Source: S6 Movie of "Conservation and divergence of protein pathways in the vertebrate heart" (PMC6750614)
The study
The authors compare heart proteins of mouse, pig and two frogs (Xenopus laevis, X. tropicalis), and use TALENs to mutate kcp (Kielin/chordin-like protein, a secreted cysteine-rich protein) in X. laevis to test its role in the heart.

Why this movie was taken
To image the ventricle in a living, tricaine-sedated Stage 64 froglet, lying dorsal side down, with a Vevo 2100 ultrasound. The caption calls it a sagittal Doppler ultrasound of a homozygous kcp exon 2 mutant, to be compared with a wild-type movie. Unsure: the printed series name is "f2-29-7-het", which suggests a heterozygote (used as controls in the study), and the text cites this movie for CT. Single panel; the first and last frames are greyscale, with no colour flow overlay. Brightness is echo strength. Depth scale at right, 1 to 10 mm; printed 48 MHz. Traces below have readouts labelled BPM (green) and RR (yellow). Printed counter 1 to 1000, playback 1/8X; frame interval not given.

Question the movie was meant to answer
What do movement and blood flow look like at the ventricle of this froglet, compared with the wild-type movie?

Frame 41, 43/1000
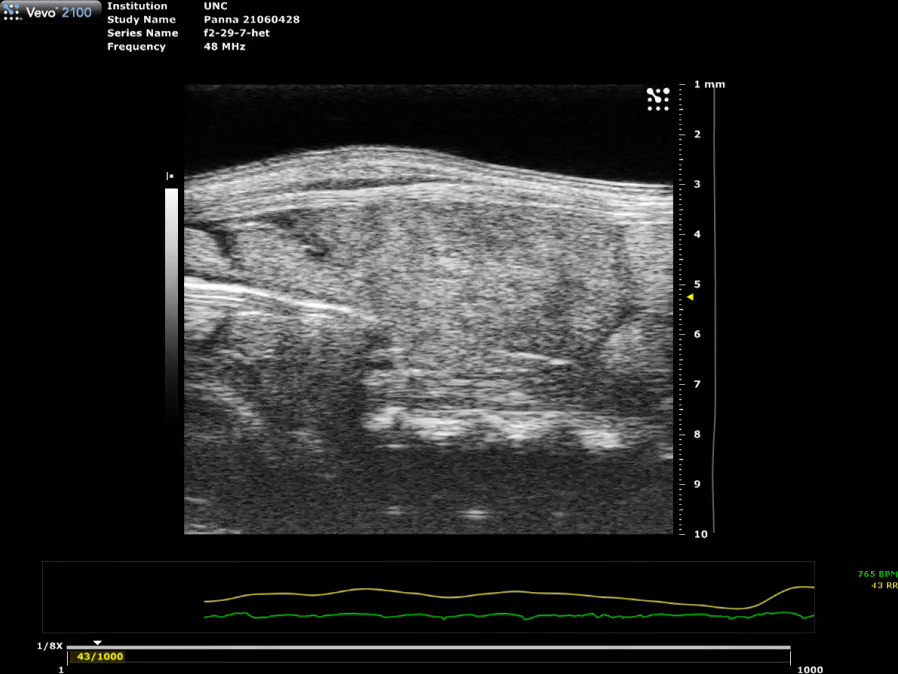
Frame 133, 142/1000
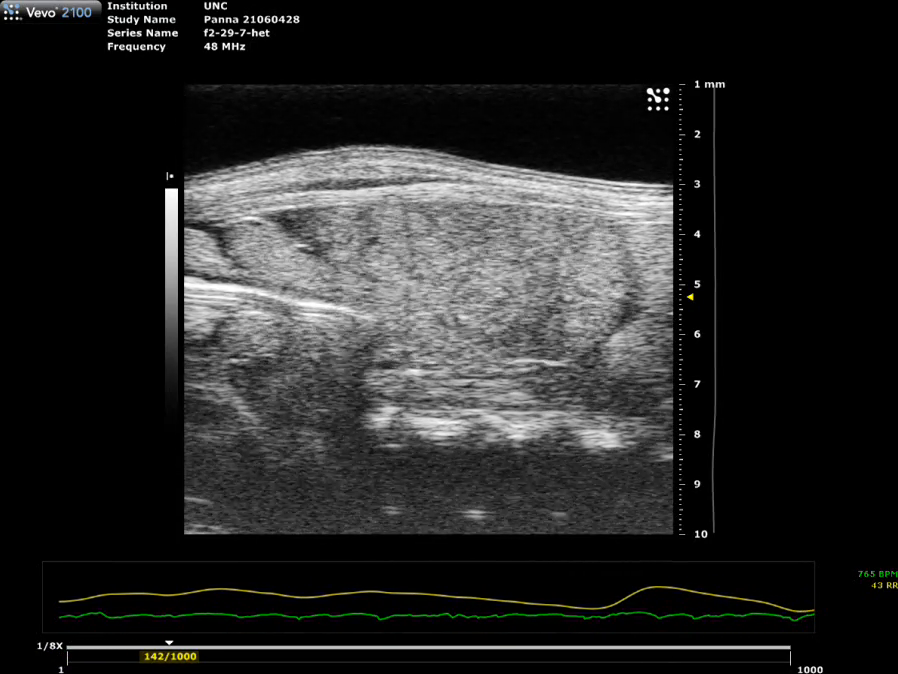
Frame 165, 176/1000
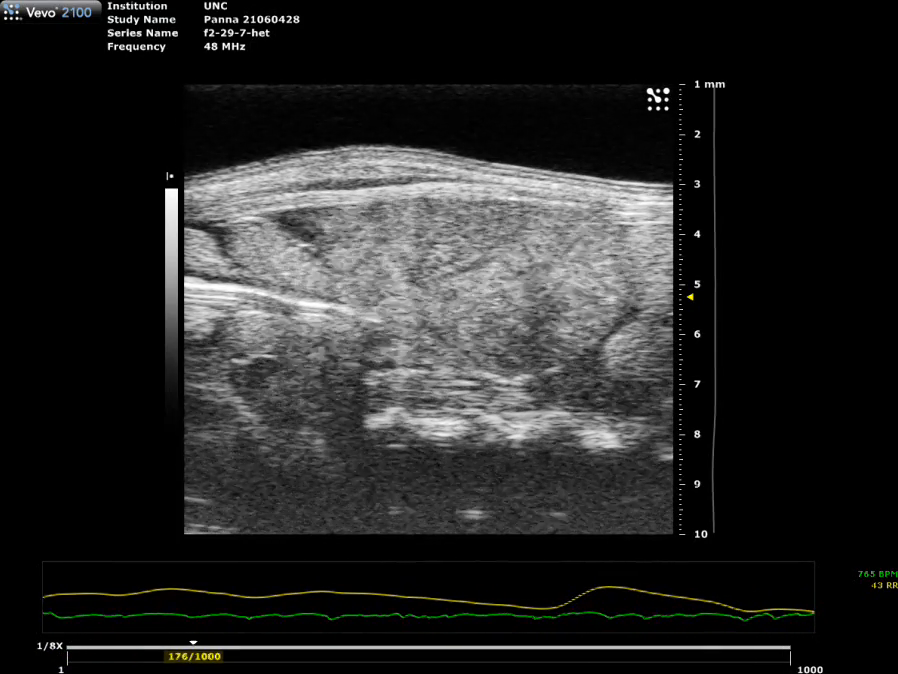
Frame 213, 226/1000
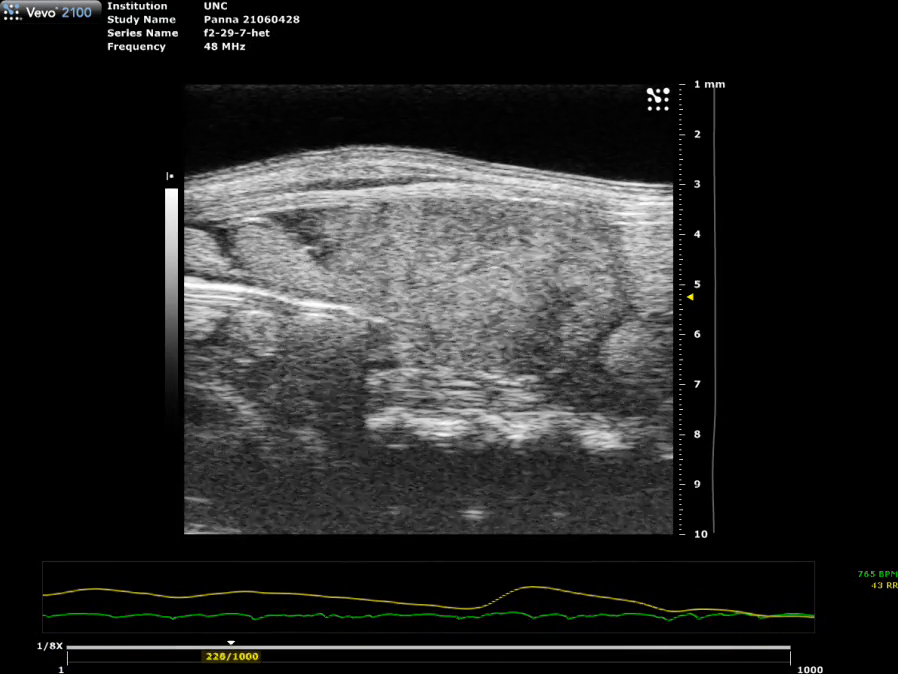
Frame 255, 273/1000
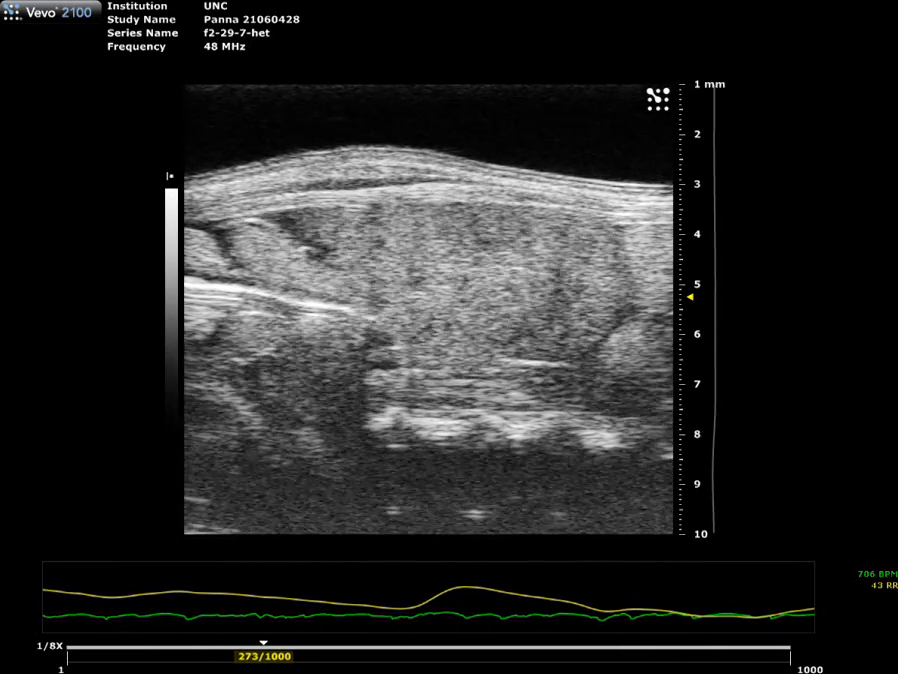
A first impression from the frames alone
The monitor may supply the missing time base: one beat would last about 0.95 s, or roughly 60 to 65 per minute. The notes leave the true rate unknown. The yellow trace has two steep humps, peaking near counts 50 and 470. From the scroll of the trace I estimate they are about 425 counts apart. The RR readout changes from 43 to 36 between frames 427 and 454, just after the second hump, as if it had been recalculated from that interval. If 36 means 36 per minute (1.67 s), one count is about 3.9 ms and the 242-count beat lasts about 0.95 s. A separate route agrees if the file plays at 30 frames per second: 1000 counts in 935 frames at 1/8X gives about 257 counts per second, or a beat of about 0.94 s. The file rate is not given, so this second route is conditional. The result is plausible for a sedated froglet, unlike the 500 to 800 BPM readouts. The trace period is not a whole multiple of the beat, so it does not simply follow the heart. One weakness is that RR goes blank by about count 772, sooner after the second hump than I would expect.

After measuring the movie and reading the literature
Breathing trace fails as a heartbeat clock
The froglet's heart repeats steadily every 242 movie counts, but the breathing readout proposed as a clock works in only one of the three movies that show it, so the estimate of about one beat per second rests on an assumed playback speed.

A frog heart should not beat 700 times a minute, yet this monitor says so. The first reader asked whether the second readout, RR, could supply the missing clock. The key test went against it: the rule works in 1 of the 3 movies that show RR numbers. The file's playback and acquisition rates could not be read at all.

What is seen. The yellow trace, rebuilt by its scroll, has steep humps peaking at counts 37 and 460. RR turns from 43 to 36 at count about 470. The heart image repeats every 242 counts, local period 242.1 +/- 1.9. The observation stands.

What fails. In this movie 36 per minute over 423 counts gives 254 counts/s. S5 has the same counts, file frames and trace scroll, yet its last two large humps, 446 counts apart, with RR 15 give 112. Skipping a hump restores 255, but that was chosen after seeing the answer. In S3, RR shows 42 with no hump and 50 just before a peak whose predecessors are 1033 px or more away, where about 450 is predicted if trace speed is equal. S1, S2 and S4 show no RR value in sampled frames. The yellow trace does not follow the heart and matches no tissue motion that I could measure. Its source is untested; drift or noise is a guess, given a froglet in a sealed bag.

What remains. The printed counter gains 15 counts per 14 file frames over the stretch read. At 1/8X and 30 fps that is 257 counts/s, so the beat would be 0.94 s, about 64 per minute. The 30 fps is assumed; 25 fps gives 53 per minute, and one post hoc S3 interval leans that way. Adult X. laevis hearts were counted at 84 +/- 6 per minute (PMC6228586), so either value is ordinary. The green BPM runs from 869 to 181 during a constant beat and is not the heart rate.

The paper gives no heart rate or frame rate in its text, Fig 6 or the ultrasound captions. A by-product: S5, captioned wild type, is printed "null", while S6, captioned mutant, is printed "het". The captions may be swapped. The null-labelled clip has a 214-count beat, but one animal each supports no genotype claim.

Verdict: a sound count-based period, a plausible but conditional rate, and a monitor clue that does not replicate. Low interest.

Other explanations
(1) RR is an average, a noise-triggered or stale value, and its 254/s match is chance (~80%). For: S5, with the same counts, frames and scroll per count, gives 446 counts x 15/60 = 112/s; RR there goes blank at count ~541 without a hump trigger and shows 15 at ~841, 138 counts after the peak. S3 shows 42 on a falling trace with no hump, then 50 19 px before a peak; the previous peaks lie 1033 and 1337 px back, not the ~450 px that the S6 scale predicts, and two later humps 400 and 361 px apart leave 50 in place in the frames sampled (assumes equal trace px/s). Against: in S5, 1020 counts between humps -317 and 703 x 15 gives 255/s and 574 x 27 gives 258/s, but the first skips a hump and the 27 was on screen before its interval ended. (2) File at 25 fps: 214/s, beat 1.13 s, 53 per minute (~20%); the 370 px between the two S3 RR changes with RR 50 would give 308 px/s, nearer the 25 fps value (314) than the 30 fps value (377), a post hoc match that speaks against my choice. (3) Other rate (~15%). (4) Green BPM as heart rate: rejected. (5) Yellow follows the heart: rejected.

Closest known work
PMC6228586 (opened): adult X. laevis in situ heart rate 84 +/- 6 per minute, counted by eye after euthanasia, kept at 20 C. Same species and order of magnitude; differs in stage, method and anaesthesia. PMC6750614 (source, opened): same clip, no heart rate or time base. PMC9770357 (opened): Doppler heart rates in adult X. laevis under far stronger MS-222; passages read gave no usable baseline number. Seven searches found no froglet ultrasound time base. Left as new: only the clip's 242-count period and a conditional rate.

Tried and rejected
BPM update cadence as a clock: gaps and mean BPM give ~226-241/s, but in S5 gap and BPM period correlate with the wrong sign (r -0.79 over 8 updates). Green dips as beats: irregular. Tissue motion at the yellow humps: none found (r 0.03 S6, -0.14 S5 between yellow and main non-cardiac component); no known body movement was available as a positive control, though the same images resolve the heartbeat. Doppler scroll ratios: with 30 fps they imply 20.8, 22.2 and 20.3 fps and flow beats of ~80-91 per minute for S1-S3, but they need equal trace px/s and are circular; S4 showed no clear flow period. Pointer-position count fit: unreliable, replaced by the printed counter. Trace-step test of frame dropping: integer steps too noisy; the printed counter was used. My first draft said that S3's RR was blank from its first frame only; the full check found 42 and 50 and lowered the RR probability.

